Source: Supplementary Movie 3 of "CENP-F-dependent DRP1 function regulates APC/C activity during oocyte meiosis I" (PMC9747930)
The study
The authors use Trim-Away, in which TRIM21 together with an injected antibody rapidly removes the antibody's target protein, on fully grown mouse oocytes (from B6D2 F1 females). They ask whether DRP1, a protein best known for mitochondrial fission, has a role in the control of meiosis I.

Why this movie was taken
It is the control for the DRP1 removal experiment. The oocyte was injected with Trim21 mRNA plus non-specific IgG, so DRP1 is not targeted, and with mRNA for mCherry-securin. Securin is an inhibitor of separase, the enzyme that cuts the cohesin holding chromosomes together. Red is mCherry-securin, and its brightness reports how much of the tagged protein is present; no other marker is shown. A single panel shows one live oocyte, filmed on a confocal microscope with a 40x objective. The printed clock gives hours:minutes after nuclear envelope breakdown (NEBD), from 00:00 to 10:00. The frame interval is not stated, and no scale bar is visible in the frames seen.

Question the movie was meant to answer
How does the level of mCherry-securin behave over time after NEBD in a control oocyte?

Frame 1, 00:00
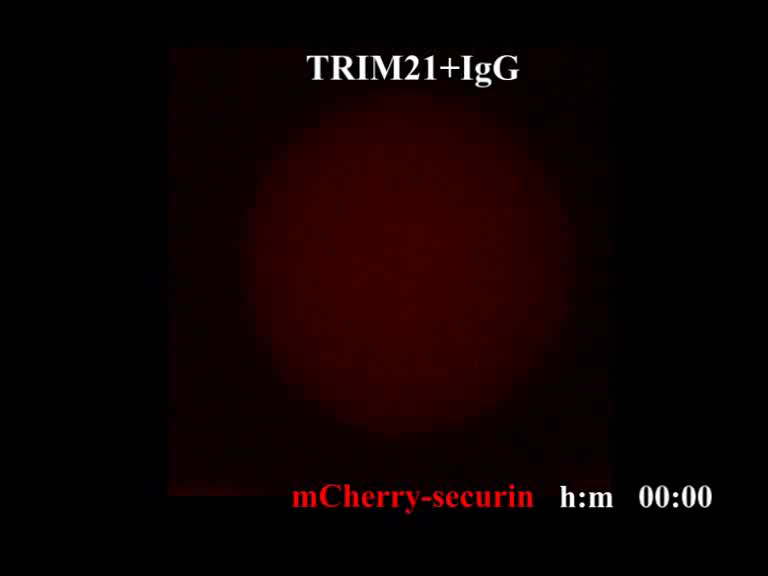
This mouse oocyte is at the start of meiosis I: CDK1-cyclin B has driven nuclear envelope breakdown, and the next task is to build a spindle and attach the paired homologous chromosomes. Cohesin along the chromosome arms holds each pair together, and securin keeps the cohesin-cutting enzyme separase inactive. In mouse oocytes generally, the spindle checkpoint restrains APC/C-Cdc20 for hours while attachments form. Once released, APC/C tags securin and cyclin B1 for proteasomal destruction, so homologues separate and a polar body is extruded.

The injected mCherry-securin is both made from its mRNA and open to APC/C-driven destruction, so its level reflects the balance of the two and a steep fall would report APC/C activation. Because the IgG has no specific target, TRIM21 should leave DRP1 in place, giving the normal timing against which DRP1 removal is judged.

At 00:00 the oocyte holds only a little mCherry-securin, seen as a dim, fairly even signal throughout the rounded cell. No distinct nuclear compartment stands out, as expected after breakdown, though coarse compression could hide subtle localisation. The low level probably reflects recent translation, perhaps held down by APC/C-Cdh1, which is known to target securin around this stage. Chromosomes and spindle are unlabelled, so their state cannot be seen.

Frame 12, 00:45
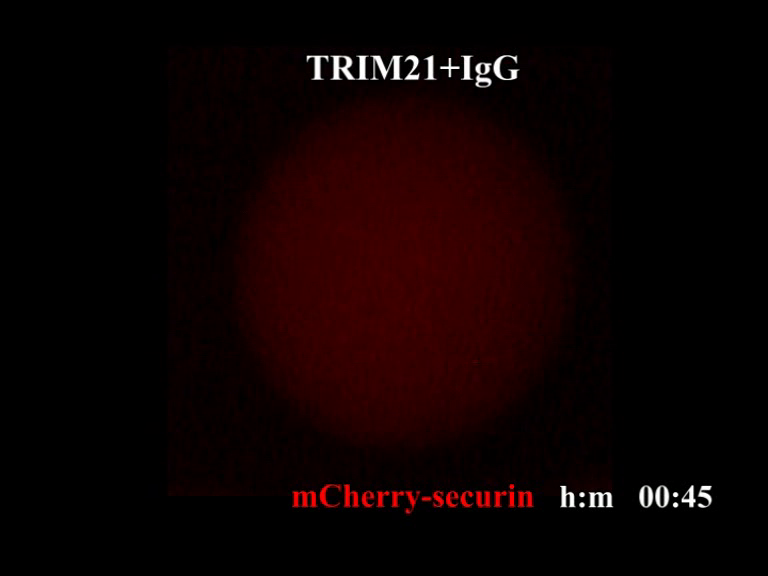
Over the first 45 minutes after breakdown the oocyte keeps its mCherry-securin close to the starting level: the signal stays dim and spread through the whole cytoplasm, flat until about 00:30 and then about a twentieth brighter by 00:45. Synthesis from the injected mRNA therefore roughly balances destruction at first and may be starting to outpace it. The gain is small, and the coarse compression of the opening pictures is easing at the same time, so the exact onset is uncertain. Nothing here resembles the steep loss that APC/C-Cdc20 activation would cause.

That fits the expected stage. In mouse oocytes generally, microtubules are only beginning to gather around the condensed chromosomes at this time, and stable kinetochore attachments are hours away, so the spindle checkpoint is probably restraining APC/C-Cdc20 and leaving separase inhibited. The level alone cannot prove this, since slow synthesis with little degradation and faster turnover of both would look much the same. The cell remains round and undivided.

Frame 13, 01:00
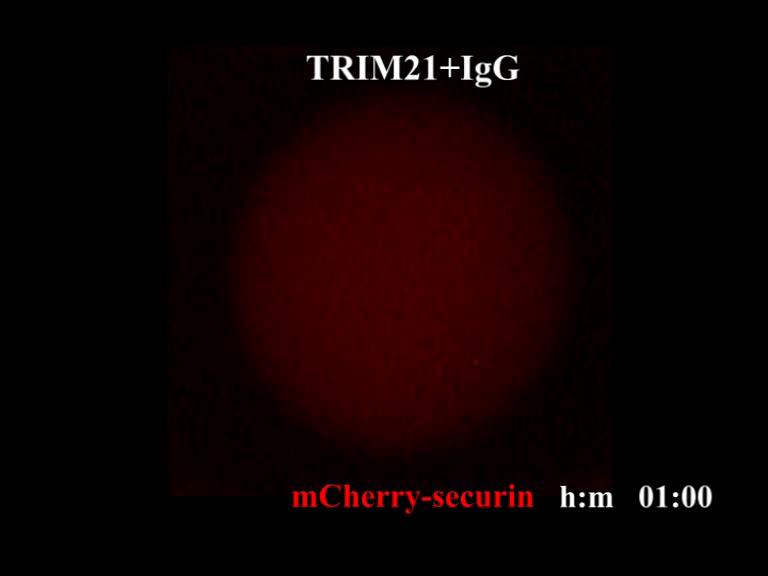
The oocyte is accumulating mCherry-securin, with translation of the injected mRNA now ahead of destruction. By 01:00 the cytoplasm is nearly a tenth brighter than at 00:45, and the gain is spread across the whole cell rather than concentrated in one region. This step is far larger than the flicker between repeats of one picture and runs in the same direction as the small gain before it, so a rise is more likely than a flat level, although one step cannot give its rate.

A cell-wide gain suits a soluble protein that diffuses freely while APC/C removes little of it. The movie cannot say whether synthesis has sped up or degradation has eased, for instance through falling APC/C-Cdh1 activity. There is still no loss of securin that would signal APC/C-Cdc20 activation, and the oocyte remains round and undivided.

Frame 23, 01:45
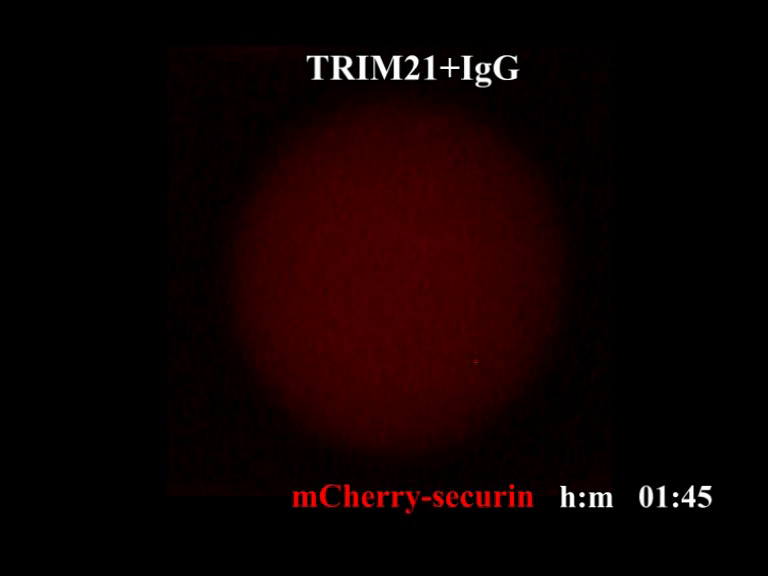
The oocyte goes on accumulating mCherry-securin slowly from 01:00 to 01:45, so translation of the injected mRNA stays a little ahead of destruction. The cytoplasm brightens by about 6% in all, cell-wide, mostly between 01:00 and 01:15 with little further change to 01:45. The gain holds once reached, which supports the rise seen at 01:00.

Net gain also means there is no sustained fall: nearly two hours after breakdown, there is no sign of the loss expected from strong APC/C-Cdc20 activity. In mouse oocytes generally, microtubules are still being organised into a bipolar spindle at this stage and most kinetochores lack stable attachments, so the checkpoint is probably still restraining APC/C. Securin available to inhibit separase would help keep arm cohesin intact, though neither is visible here. The cell remains round, without a polar body.

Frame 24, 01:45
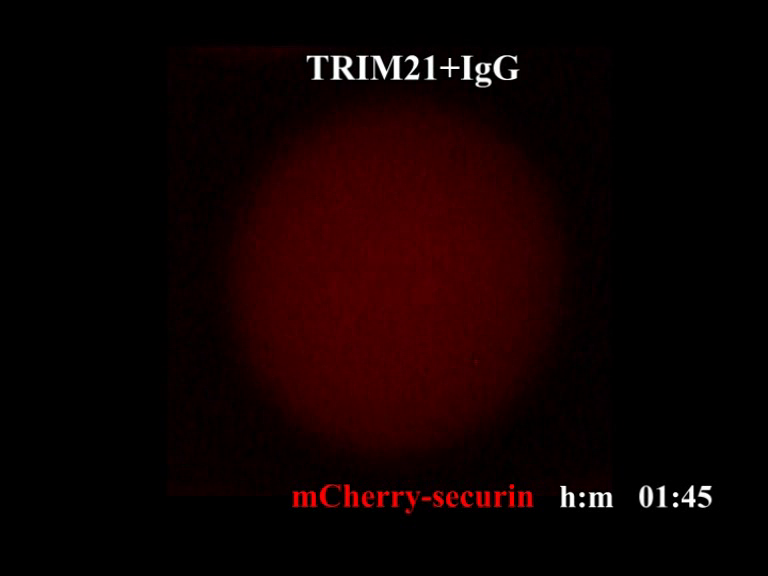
The oocyte takes a further step up in mCherry-securin, with the cytoplasm about 7% brighter across the whole cell, so translation is still outrunning destruction. The clock reads 01:45 in both pictures, but the cell image itself has been renewed, so this is most simply a later moment shown before the clock advances. The gain can therefore be believed, but no rate can be read from it.

It continues the direction of the earlier steps at 01:00 and 01:15, which makes gradual accumulation the best reading of the first two hours. The cell is round and undivided, and the absence of any fall is still consistent with APC/C-Cdc20 being restrained, probably by the spindle checkpoint.

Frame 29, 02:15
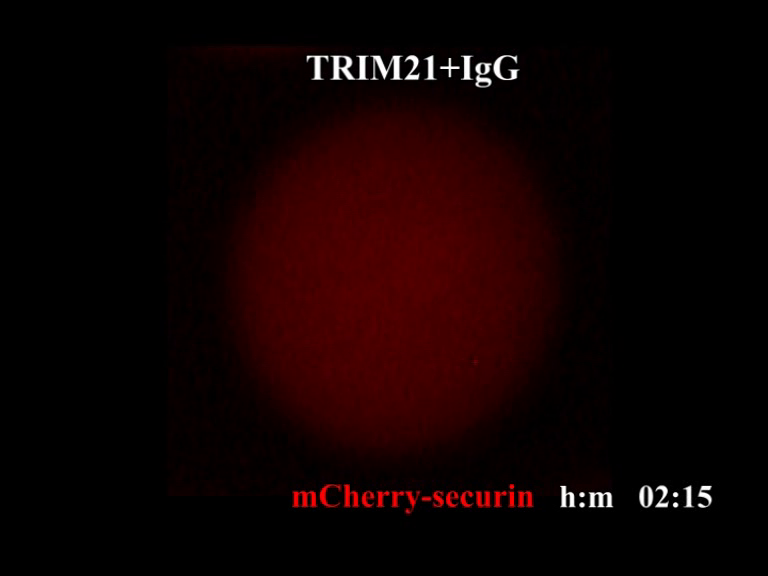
The oocyte keeps gaining mCherry-securin from 01:45 to 02:15, by only about 4%, spread through the whole cytoplasm. Translation therefore remains modestly ahead of destruction. APC/C-Cdh1 is one possible brake on accumulation, since other work in mouse oocytes finds that it turns securin over in early prometaphase I (PMC8280194), but this movie cannot test that.

More than two hours after breakdown, the oocyte has still shown no sustained securin loss, so strong APC/C-Cdc20 activity has probably not begun. In mouse oocytes generally, the spindle is becoming bipolar around now, while stable kinetochore attachments build up over the following hours. The growing pool would help keep separase inhibited during that work. The cell is still round, with no polar body.

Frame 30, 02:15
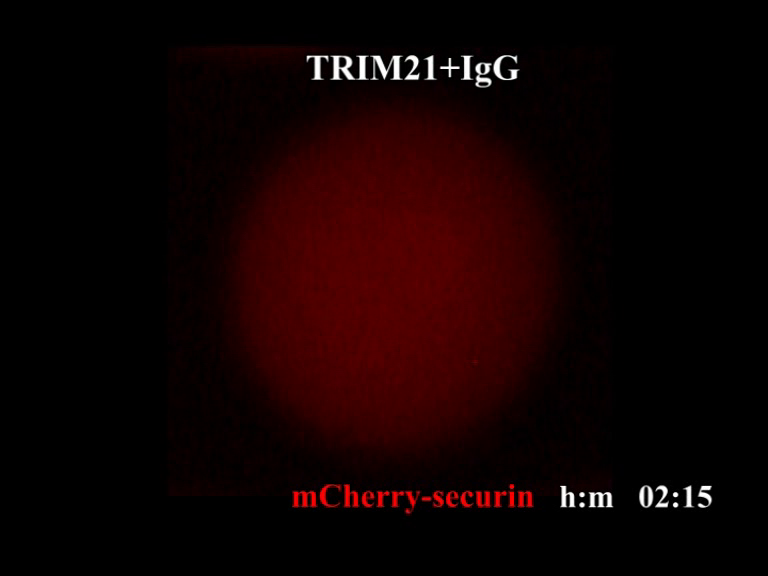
The oocyte shows another cell-wide gain in mCherry-securin, of about 7%, so synthesis is still ahead of destruction. The clock reads 02:15 in both pictures, but the image of the cell has been renewed, as happened at 01:45; the pictures and the printed time advance out of step, and no rate can be taken from this step alone.

Steps in the same direction have now built up over two hours, which makes slow accumulation from the injected mRNA much likelier than drift or compression. Securin stays spread through a round, undivided cell, with no loss that would point to strong APC/C-Cdc20 activity. Spindle assembly and kinetochore attachment are probably progressing, but neither is labelled, so the securin level says nothing direct about how far they have got.

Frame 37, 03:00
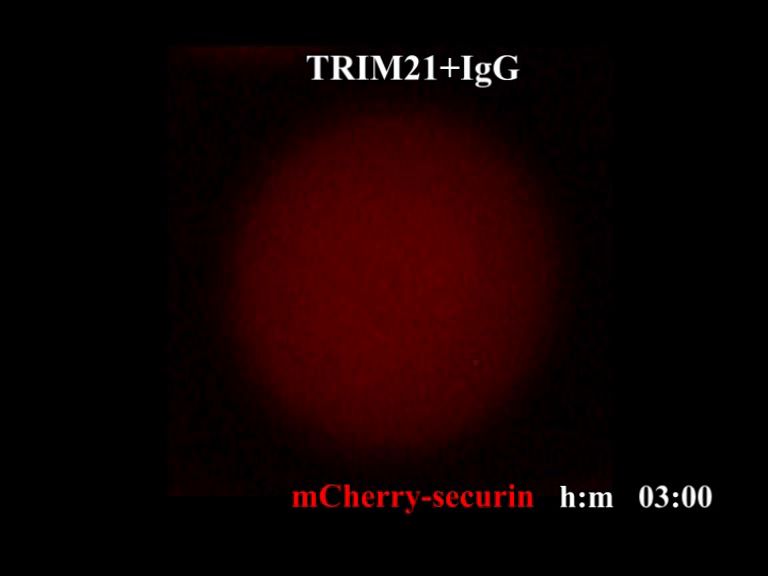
The oocyte adds about 5% to its mCherry-securin from 02:15 to 03:00, in one cell-wide step around 02:45 that is then held. Translation of the injected mRNA is therefore still modestly ahead of destruction, at a pace like that of the previous two hours.

The continued absence of a fall argues against strong net securin destruction by APC/C-Cdc20 so far. In mouse oocytes generally, this is mid-prometaphase I: a bipolar spindle has usually formed or is close to forming, but many kinetochores still need stable attachments, so the checkpoint probably remains active. Separase is presumably still inhibited, by endogenous as well as tagged securin and by CDK1-cyclin B1. The oocyte remains round, with no polar body.

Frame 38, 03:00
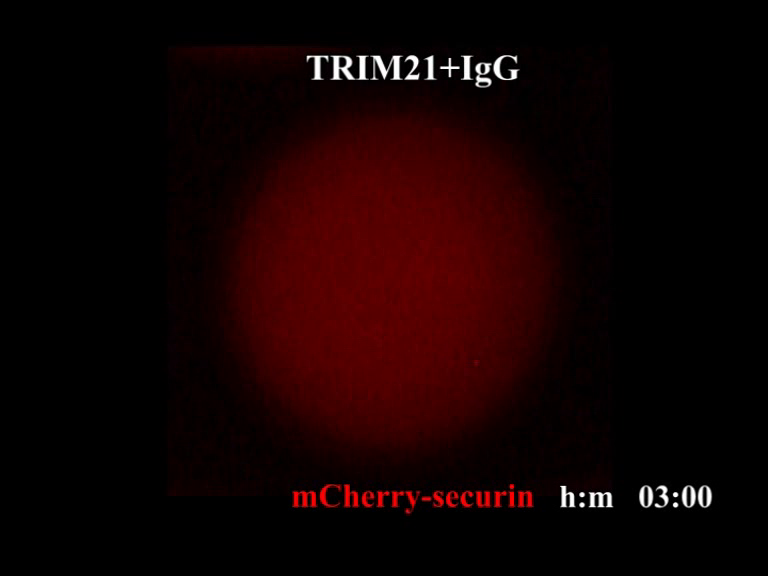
The oocyte takes one more cell-wide step up in mCherry-securin, of about 6%. The clock still reads 03:00, but the picture of the cell has been renewed, so this is most simply a later moment and translation continues to outpace destruction.

Net accumulation, without any sustained loss, gives no sign of strong APC/C-Cdc20 activity. The checkpoint is probably still restraining APC/C while kinetochore attachments mature, but the securin level cannot show this directly, because slow synthesis with little degradation and faster synthesis with partial turnover would give the same rise. The cell is round and undivided.

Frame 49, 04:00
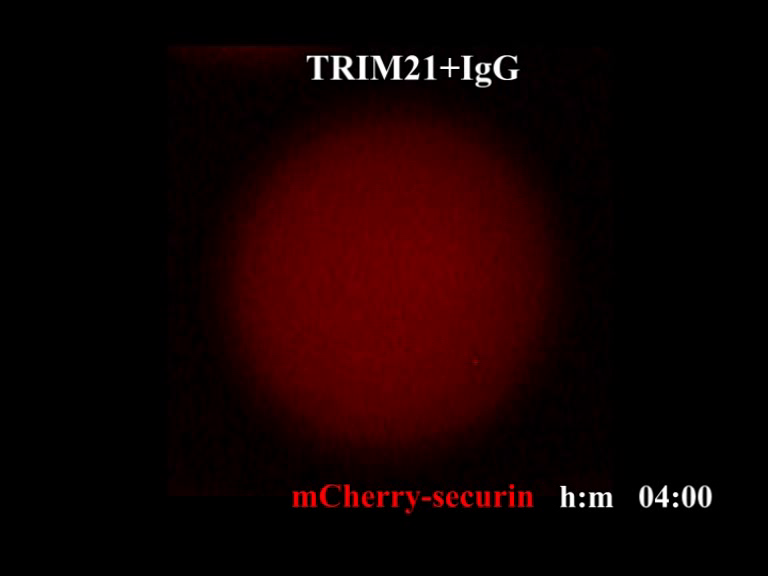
The oocyte keeps accumulating mCherry-securin, with translation of the injected mRNA outpacing destruction. From 03:00 to 04:00 its cytoplasm brightens by about 13%, in steps that all run in one direction across most of the cell. The cell has not visibly shrunk, so simple concentration of the protein is unlikely. The rise continues that of the previous two hours at a similar pace, which makes drift in focus or illumination a weak explanation for it.

Net gain means APC/C is removing less securin than the oocyte makes. In mouse oocytes generally, APC/C-Cdh1 activity declines during prometaphase I while the checkpoint restrains APC/C-Cdc20, so easing destruction could contribute; but a rise this regular needs no change in turnover, and steady synthesis or delayed mCherry maturation could also account for it. More securin should help keep separase inhibited while kinetochores attach. The oocyte remains round, without a visible polar body.

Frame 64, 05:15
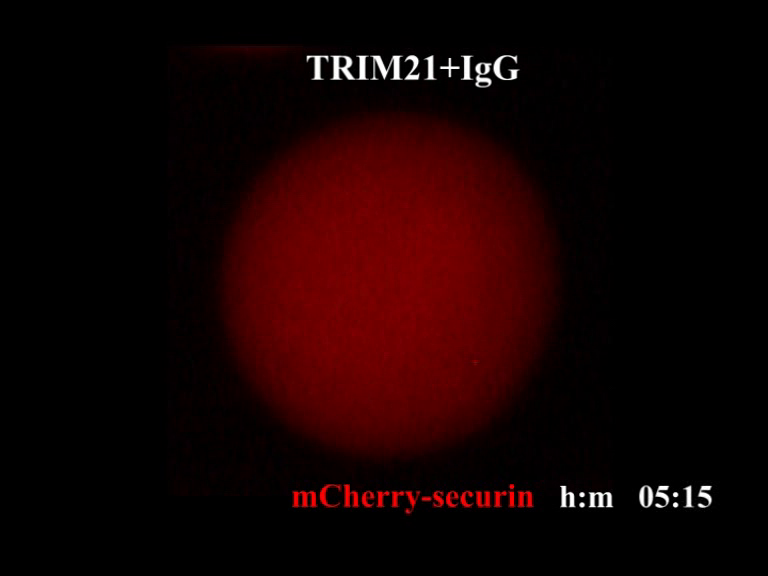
The oocyte continues to build up mCherry-securin, so translation of the injected mRNA is still outpacing destruction. From 04:00 to 05:15 its cytoplasm brightens gradually, through small steps that mostly run in one direction, and the gain is shared across the cell, as expected for a freely diffusing protein. This strengthens the 04:00 reading of net accumulation. The cell's edge looks crisper, but that change appears while the clock still reads 04:00, so compression or focus is likelier than a change at the cortex, and either could affect the apparent brightness slightly.

No fall has begun, so APC/C-Cdc20 is not yet removing securin faster than it is made. In mouse oocytes generally, the spindle is bipolar by now and kinetochore attachments are maturing, so checkpoint signalling is probably weakening but still sufficient to delay net destruction. The growing pool gives separase additional inhibitor, and the oocyte remains round, without a visible polar body.

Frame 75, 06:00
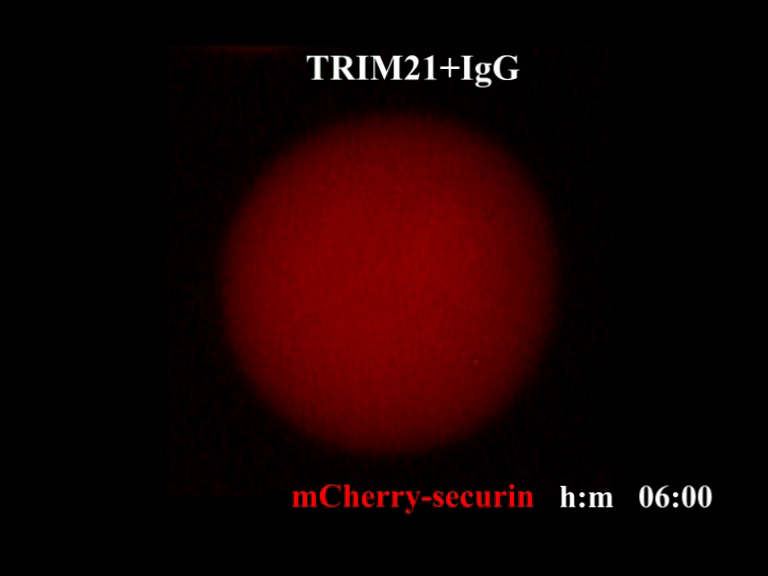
The oocyte is still accumulating mCherry-securin six hours after breakdown, so translation of the injected mRNA continues to outrun destruction. From 05:15 to 06:00 its cytoplasm brightens by about a tenth, in small steps with no reversal beyond the flicker. The gain is cell-wide and the cell's size is steady. Five hours of rise in one direction makes drift in focus or compression a weak explanation.

The pool has not yet turned down, so net securin loss has not begun by 06:00. APC/C-Cdc20 could already be partly active, but not enough to exceed synthesis. In mouse oocytes generally, securin begins to fall about three hours before polar body extrusion, in late prometaphase I while checkpoint signal is still detectable (PMC8280194), so the oocyte is probably near that turning point while its kinetochore attachments mature. Until then the larger pool should help keep separase inhibited. The oocyte remains round, without a visible polar body.

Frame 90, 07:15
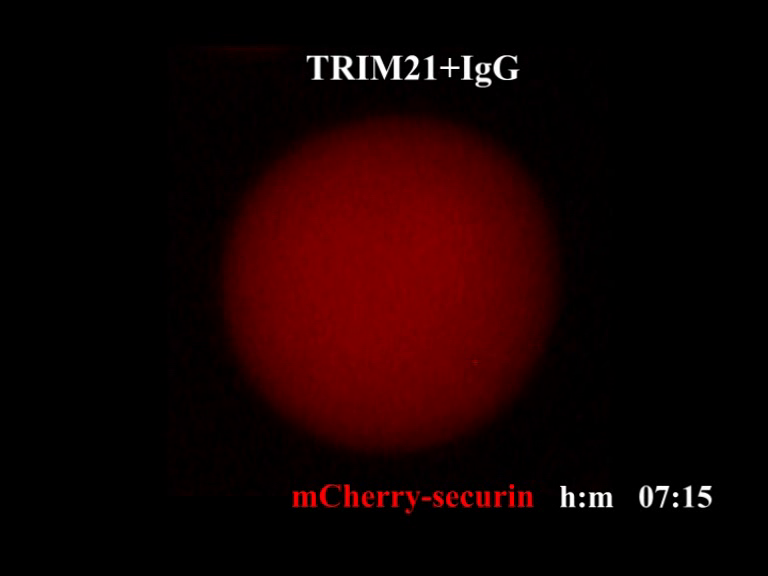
The oocyte has switched from accumulating mCherry-securin to losing it, so destruction now slightly exceeds translation. The cytoplasm gains only about 3% more between 06:00 and its peak at 06:45, when it is roughly 2.4 times as bright as at breakdown, and then dims across the whole cell by about 5% at 07:00 and holds there at 07:15. That dip is small but well outside the flicker between repeats of one picture.

A slowing gain followed by loss is what early APC/C-Cdc20 activity would produce: as kinetochore attachments mature and checkpoint signalling weakens, more securin goes to the proteasome until loss overtakes synthesis. In mouse oocytes generally, significant securin loss begins once Cdc20 becomes the main APC/C activator, about six hours after breakdown (PMC8280194). Slowing translation or photobleaching could also flatten the curve, so the cause is not settled by so small a dip. Separase is probably still inhibited, since most of the tagged pool remains and the oocyte is round, without a visible polar body.

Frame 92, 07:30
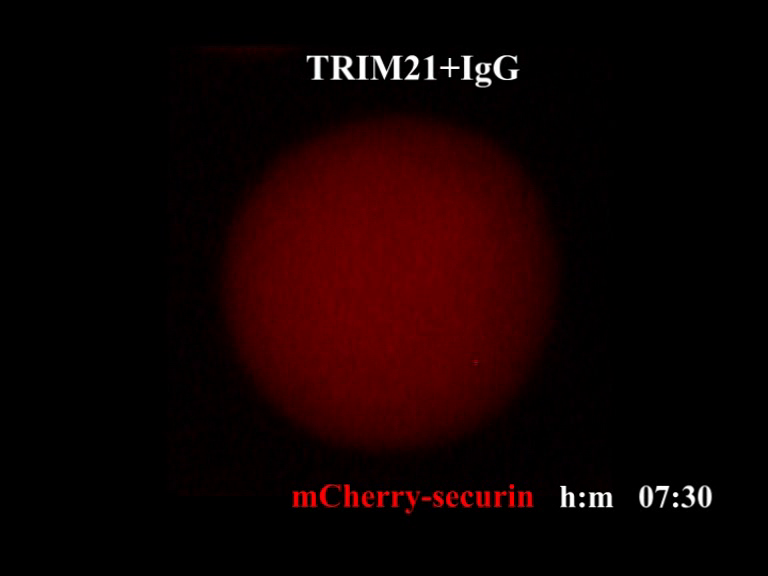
The oocyte has moved into fast net destruction of mCherry-securin: loss now far exceeds translation of the injected mRNA. From 07:15 to 07:30 its cytoplasm dims by about a fifth, much more than the 5% fall at 07:00 and in the same direction, so that fall was the start of this decline. Part of the drop occurs while the clock still reads 07:30, so the exact rate is uncertain.

The loss is cell-wide, as expected when a freely diffusing protein is ubiquitinated by APC/C-Cdc20 and degraded by proteasomes. The cell's size and outline hold steady, which argues against dilution or a large focus shift, and gradual bleaching would not turn steep so abruptly. The checkpoint has therefore probably been satisfied or weakened enough to release APC/C. About three quarters of the peak signal remains, so separase is probably still largely inhibited, and the oocyte is round, without a visible polar body.

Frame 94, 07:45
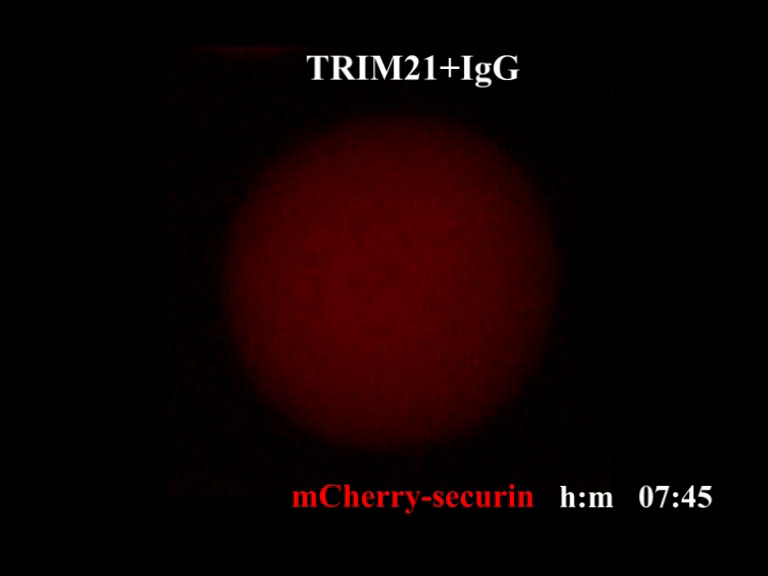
The oocyte keeps destroying mCherry-securin faster than it makes it. The level is steady while the clock reads 07:30, then falls by about a fifth by eye at 07:45, across the whole cytoplasm and without a change in cell size. A second clear drop, following the one at 07:30, makes sustained APC/C-Cdc20-driven proteolysis the best reading and a single illumination or focus shift less likely. The small dark patches near the cell centre are within what compression produces, so they cannot be assigned to the spindle.

Other work in mouse oocytes shows that securin not bound to separase is destroyed first, in late prometaphase I, while the separase-bound fraction is protected until later. This early loss may therefore be draining mostly surplus securin, with separase still inhibited and cyclin B1 probably falling in parallel. The oocyte remains round, without a visible polar body, and well over half of the peak signal is probably still present.

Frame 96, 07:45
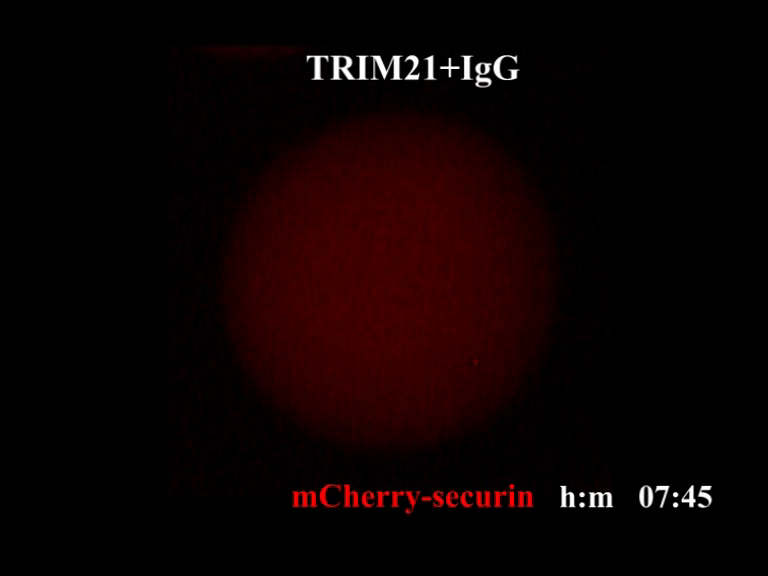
The oocyte is still losing mCherry-securin: the cytoplasm dims by roughly a further fifth, across the whole cell, with no clear change in its size or outline. The clock reads 07:45 throughout, but the picture of the cell has been renewed, so cell images and printed time advance out of step and no rate can be read from this step alone.

A third drop in the same direction strengthens the case for sustained APC/C-Cdc20 proteolysis over a one-off focus or illumination shift. By display brightness, just under half of the peak signal now remains, though brightness may not scale linearly with protein. As the surplus shrinks, destruction should increasingly reach the securin bound to separase, moving the oocyte toward separase release. That has probably not happened fully: much tagged securin persists, cyclin B1-CDK1 may add inhibition, and the cell is round, without a visible polar body.

